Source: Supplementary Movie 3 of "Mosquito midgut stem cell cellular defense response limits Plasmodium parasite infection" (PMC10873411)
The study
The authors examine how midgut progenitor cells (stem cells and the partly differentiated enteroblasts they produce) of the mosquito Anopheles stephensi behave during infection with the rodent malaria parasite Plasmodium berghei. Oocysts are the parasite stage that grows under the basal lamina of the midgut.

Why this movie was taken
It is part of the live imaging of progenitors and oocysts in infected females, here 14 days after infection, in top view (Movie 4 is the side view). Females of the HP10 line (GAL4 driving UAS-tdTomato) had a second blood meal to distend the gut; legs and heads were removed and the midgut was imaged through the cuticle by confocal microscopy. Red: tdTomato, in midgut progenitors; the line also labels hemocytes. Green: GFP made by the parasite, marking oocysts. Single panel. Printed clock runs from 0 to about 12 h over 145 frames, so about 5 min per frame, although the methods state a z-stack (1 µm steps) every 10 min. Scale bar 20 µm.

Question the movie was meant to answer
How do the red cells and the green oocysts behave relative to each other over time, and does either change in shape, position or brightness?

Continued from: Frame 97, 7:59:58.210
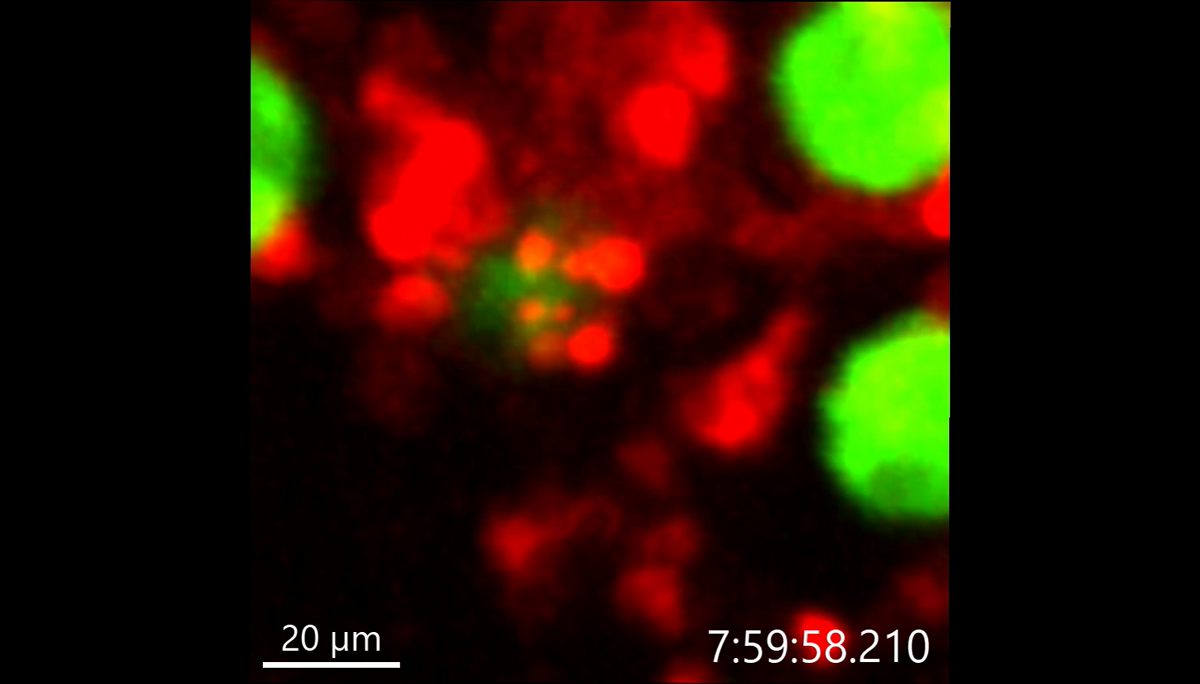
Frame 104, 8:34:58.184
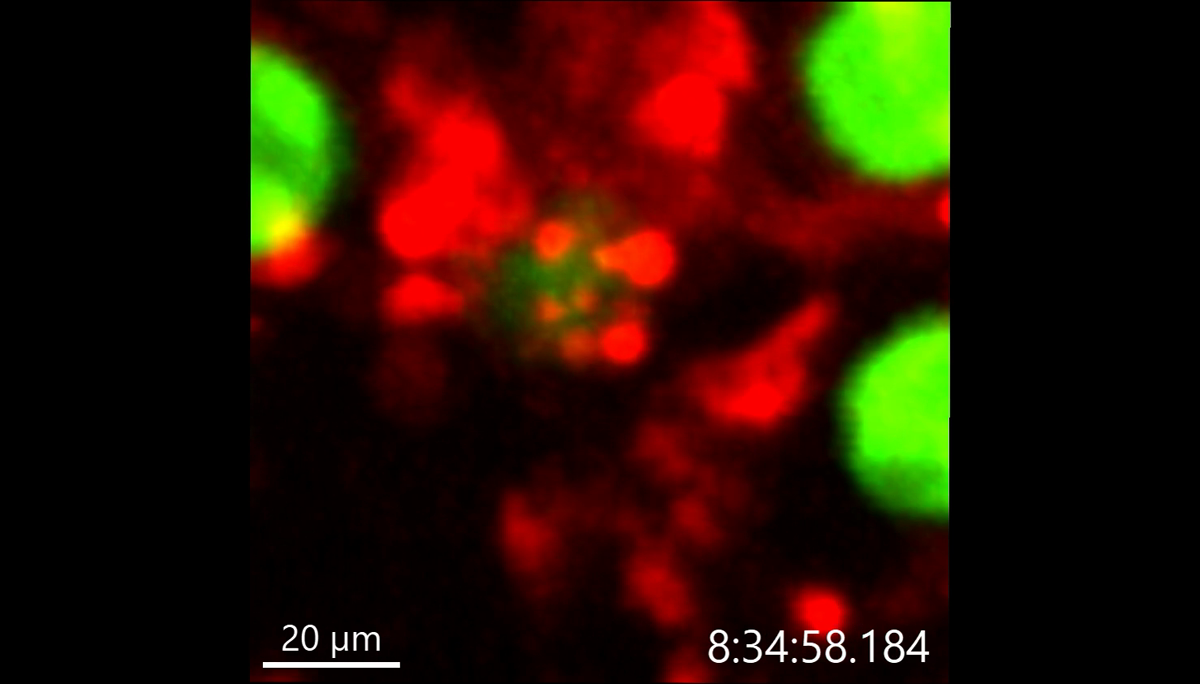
The broken oocyst and the tdTomato bodies on it settle into a slower phase: the pieces keep their arrangement, with no new splitting or rejoining. The knob on the right lobe narrows from a blunt bulge to a tapered tip, and the two small spots move about 1 µm further apart, so some remodelling continues. Stable pieces fit leftover fragments of a dying cell, although resting hemocytes would look much the same. Residual GFP fades only a little, suggesting that most of the freely draining material has gone.

Intact-looking cells around it change more. The compact oval cell flares to about 12 µm and becomes wedge-shaped without dividing, while the triangular cell's base spreads sideways and its process leans over. The angular cell's detached tip stretches toward the oocyst. Spreading is plausible, but gut tilting could contribute.

Another oocyst gains tdTomato overlap at its margin from about 8:20, yet stays round and bright, so contact alone is not followed by immediate GFP loss. The wall shifts another 3–4 µm.

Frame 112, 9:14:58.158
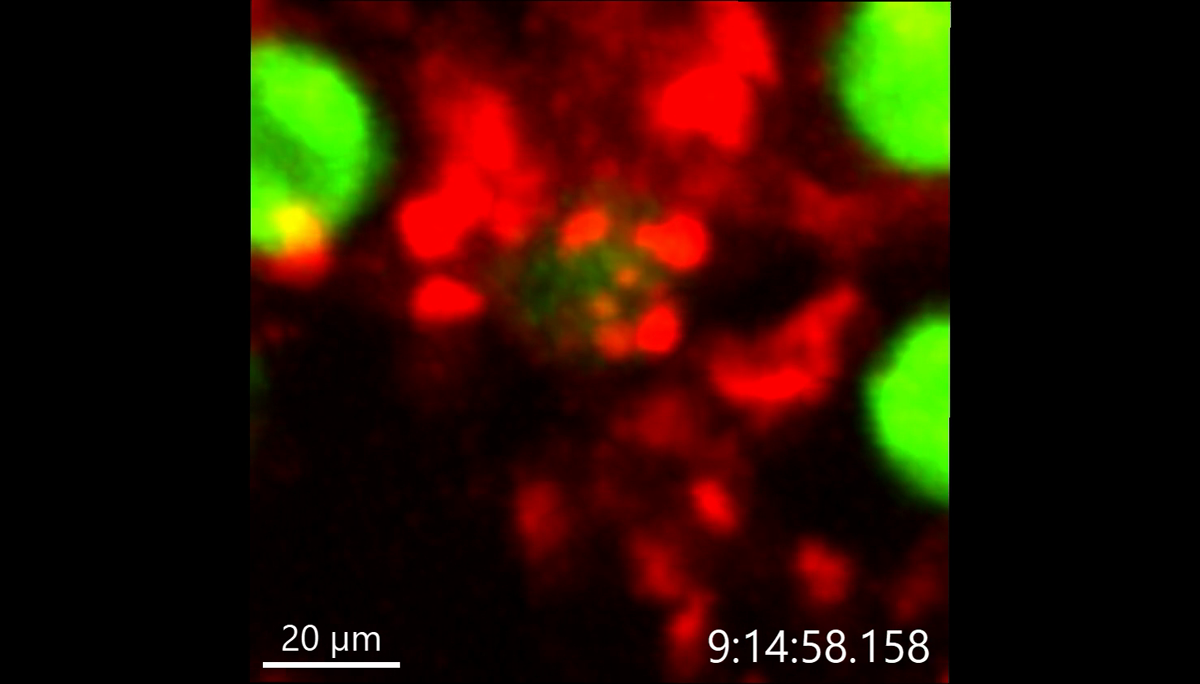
The tdTomato bodies on the broken oocyst become active again after their pause, so at least some may still belong to a living cell. Around 8:50 the two small spots merge into a short, kinked strand, then separate and end about 2–3 µm nearer the right-hand pieces. The left lobe stretches from about 5.5 to 7 µm after 9:00, and the right lobe's tapered tip fills out again. This reversibility fits fine connections or motile hemocytes better than inert debris, though collapsing capsule contents could also carry fragments. Residual GFP changes little.

The triangular cell's bright base spreads from about 8 to 15 µm while its centre dims, leaving a bent, bright-edged form. Cytoplasm moving outward, a vacuole or tilting could explain this. The compact oval cell broadens to about 14 µm without dividing.

The oocyst with marginal tdTomato overlap stays bright and round after nearly an hour of apparent contact. The wall slides another 4–5 µm, and a small cell below brightens, probably entering focus.

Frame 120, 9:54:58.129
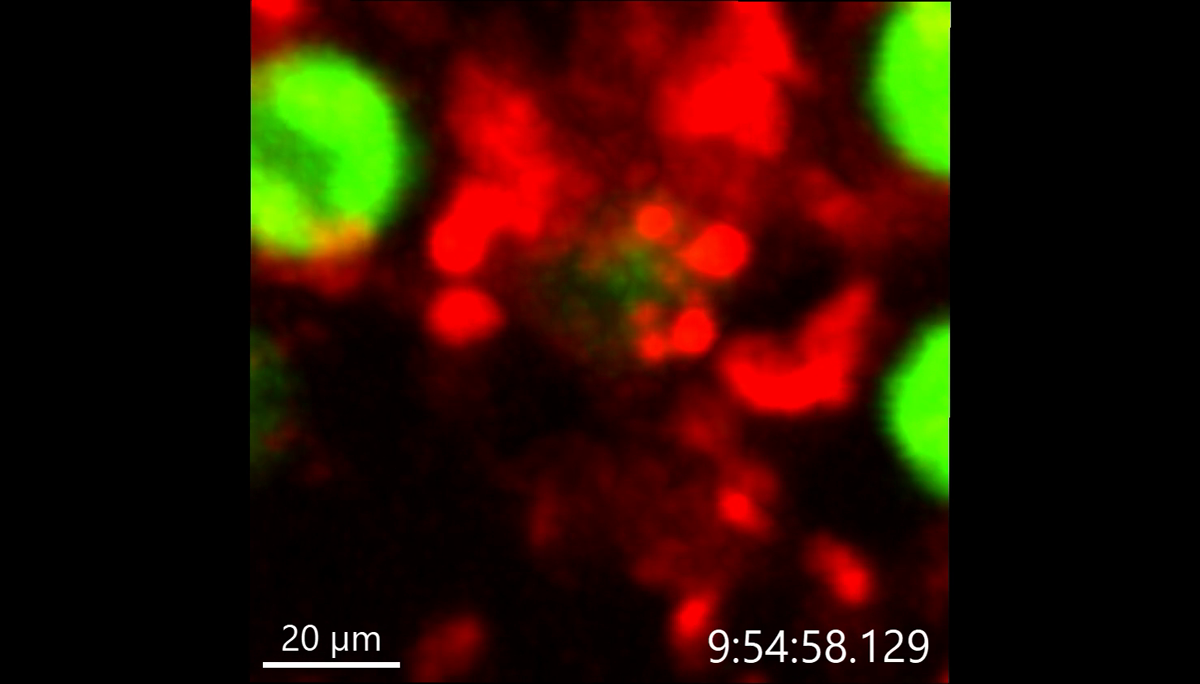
The tdTomato bodies on the broken oocyst gather toward its far side and round up. The left lobe shortens from about 7 to 5 µm and steadily closes on the right lobe, their centres going from roughly 13–14 to 9 µm apart, which exceeds the shared tissue shift of about 4 µm. The right lobe's blunt end becomes a fine tip, and the upper small spot fades. A retracting cell with thin links, converging hemocytes, or a collapsing capsule dragging fragments would all fit. The GFP residue thins only slightly.

Beside it, the angular cell's second arm brightens, giving a forked form, while its other end rounds. Its detached tip thickens into an oval without visibly rejoining the cell. The triangular cell's base fills to about 18 µm, so the earlier dim centre was probably not a lasting vacuole.

At the contacted neighbouring oocyst, the overlap spreads along the margin and weakens, yet GFP stays bright after about 95 minutes. A dim GFP-positive body enters beyond it, either a deeper oocyst or another weakened one.

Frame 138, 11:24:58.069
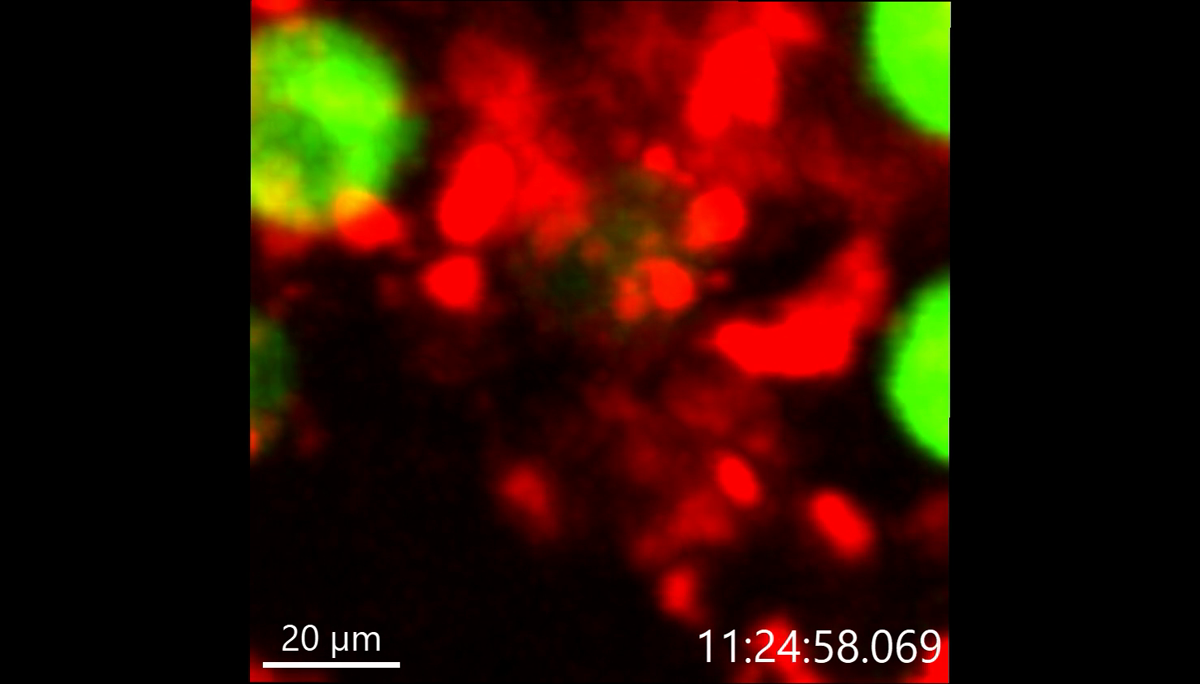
The tdTomato bodies on the broken oocyst resume budding and spreading, so their earlier gathering did not last. The left lobe shrinks to about 4 µm and moves away from the right one, while the lower fragment gains a tiny outlying spot by 10:55 and broadens to about 8 µm. Living, linked cell parts or hemocytes fit, though continued fragmentation does too. Residual GFP thins further beneath speckled tdTomato.

The angular cell rounds into a smooth oval about 14 µm long, while its dimmer second arm extends toward the damaged parasite. The triangular cell fills its notch by about 10:40, suggesting spread cytoplasm, whereas the formerly wedge-shaped cell narrows again without dividing.

At the contacted neighbouring oocyst, marginal tdTomato condenses into a distinct body about 10 µm long. After about 10:45 the brightest part of that oocyst contracts and the dim patch already inside it widens, but its mean GFP falls by only about 5–10%, while the oocysts opposite stay bright. This could be early damage, but it remains round and about 32 µm across, so a depth shift is equally plausible.

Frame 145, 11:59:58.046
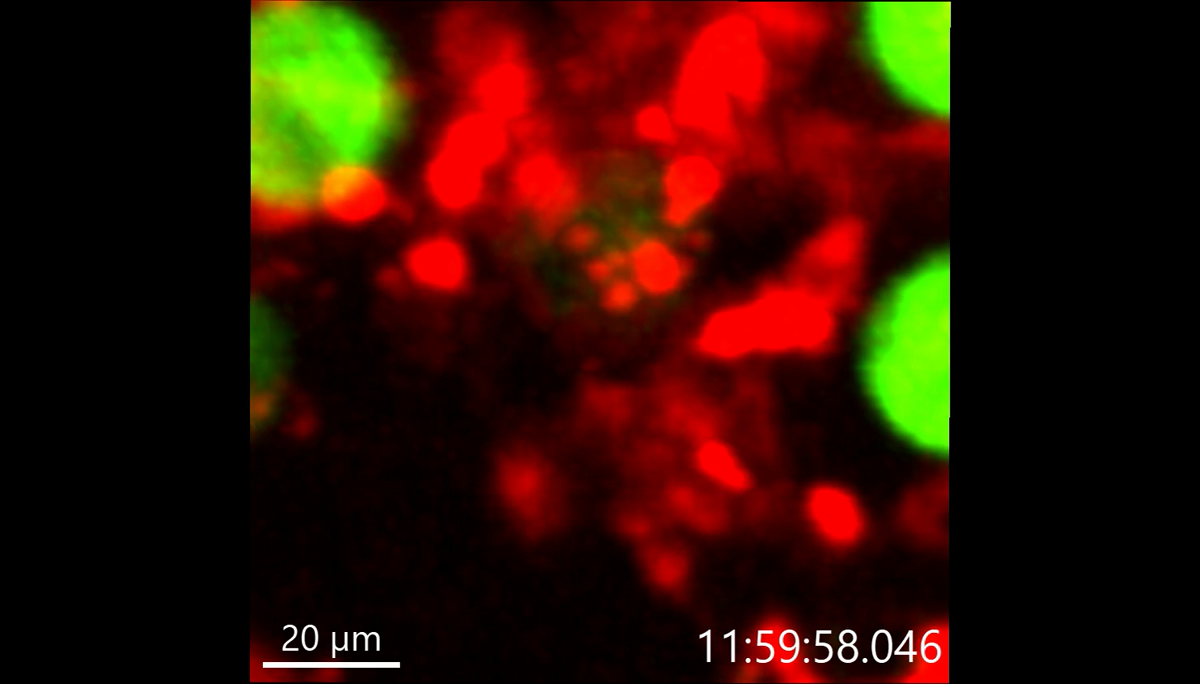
The broken oocyst ends the movie as a faint GFP residue dotted with tdTomato bodies, and finer pieces are still appearing on it. The small outgrowths beside the lower fragment resolve into several separate spots, mostly after 11:50, while the right lobe keeps a tapered tip. Continued blebbing or fragmentation fits, though the linkage in depth is unknown.

The neighbouring oocyst recovers only in part: its dim interior widens slightly further until about 11:45, then shrinks again, but a dim patch remains and its mean GFP is nearly unchanged. This small reversal makes a depth or tilt effect more likely than progressive damage, without excluding it. The tdTomato body on its margin rounds to about 9 µm, and the parasite stays round beneath it after more than three hours of apparent contact.

The angular cell changes from a smooth oval to a constricted, two-lobed form, and its second arm condenses into a rounded body. The triangular cell's process brightens at its end while its link to the base dims, suggesting cytoplasm shifting.

Over 12 hours, then, one oocyst clearly broke down amid remodelling tdTomato cells; whether they attacked it, cleared it or were injured by it remains open.

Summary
The mosquito midgut epithelium is maintained by basal progenitors, and *P. berghei* oocysts grow in the same layer, beneath the basal lamina. tdTomato cells can therefore touch parasites, although hemocytes carry the same label. For about 4.7 h, the cells overlapping the central oocyst reversibly lengthened, rounded and redistributed cytoplasm while the parasite stayed round, narrowing from about 34 to 31 µm. Between about 4:40 and 5:00 its total GFP fell by about 30%, mostly around the periphery, as tdTomato signal spread across it. Loss then continued for hours: about 40% of the signal present at 4:40 remained at 6:40 and about 20% at 8:00, while the outline contracted to about 25 µm, probably because the capsule had been breached. From about 6:50 to 7:15 the adjoining tdTomato cells separated into rounded bodies, which later rejoined, budded and rearranged. By 12:00 only a faint, speckled residue remained. Neighbouring oocysts stayed largely round and bright, including one with apparent tdTomato contact for over three hours. The gut wall moved as a sheet, and I saw no clear progenitor division or long-range migration.

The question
The movie answers this partly. It clearly shows both partners changing: tdTomato cells remodel on the central oocyst, which shrinks and loses its GFP, while neighbouring oocysts survive. Frames at 0:00 and 3:20 show contact with an intact parasite; 4:40–5:00 covers the abrupt first loss; 6:40 shows lobed cells on a reduced remnant; 9:14 and 12:00 show scattered bodies on residue. Positions change mainly through shared gut movement, though bodies on the damaged oocyst also rearrange. Brightness is less certain because depth varies. Top view cannot show engulfment; the companion side view shows tdTomato cells flanking and indenting one half of the parasite, which narrows to a wedge between them. The companion day-10 top view also shows an oocyst losing its GFP after hours of tdTomato contact, so the order repeats, but order alone cannot establish whether the cells killed the parasite, cleared it or responded to its rupture.

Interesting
First, the central oocyst narrowed and dimmed before its collapse, but the narrowing stopped by about 2:35 and its GFP recovered by about 30% before 3:40. A change of depth fits this better than a parasite already leaking. Its capsule could still have been fragile, since *P. berghei* capsules weaken during sporulation and give way under mechanical pressure (PMC10721906), so pressing by cells or by the gut wall might be enough. Confidence is low to moderate; volumetric imaging with a capsule marker and a parasite viability dye would test this.

Second, tdTomato cells broke into rounded bodies beside the broken oocyst about two hours after its first GFP loss. This could be local cell death, blebbing or several hemocytes separating. I am confident in the rounding, not its cause; caspase and membrane reporters, with separate progenitor and hemocyte labels, would distinguish these.

Third, tdTomato changes across the whole field: the labelled area shrinks by nearly half until 3:00, then more than doubles by 12:00. The triangular and compact oval cells grow larger and brighter within this general rise, so their growth is not evidence of a response to the nearby broken parasite. Tissue moving closer to the objective, other cells entering the field, or a gut-wide rise in driver activity after the blood meal could each explain it. Confidence in the rise is high, in its cause low; measuring 3D cell volume and reporter level near intact and ruptured oocysts, and in uninfected guts, would test it.

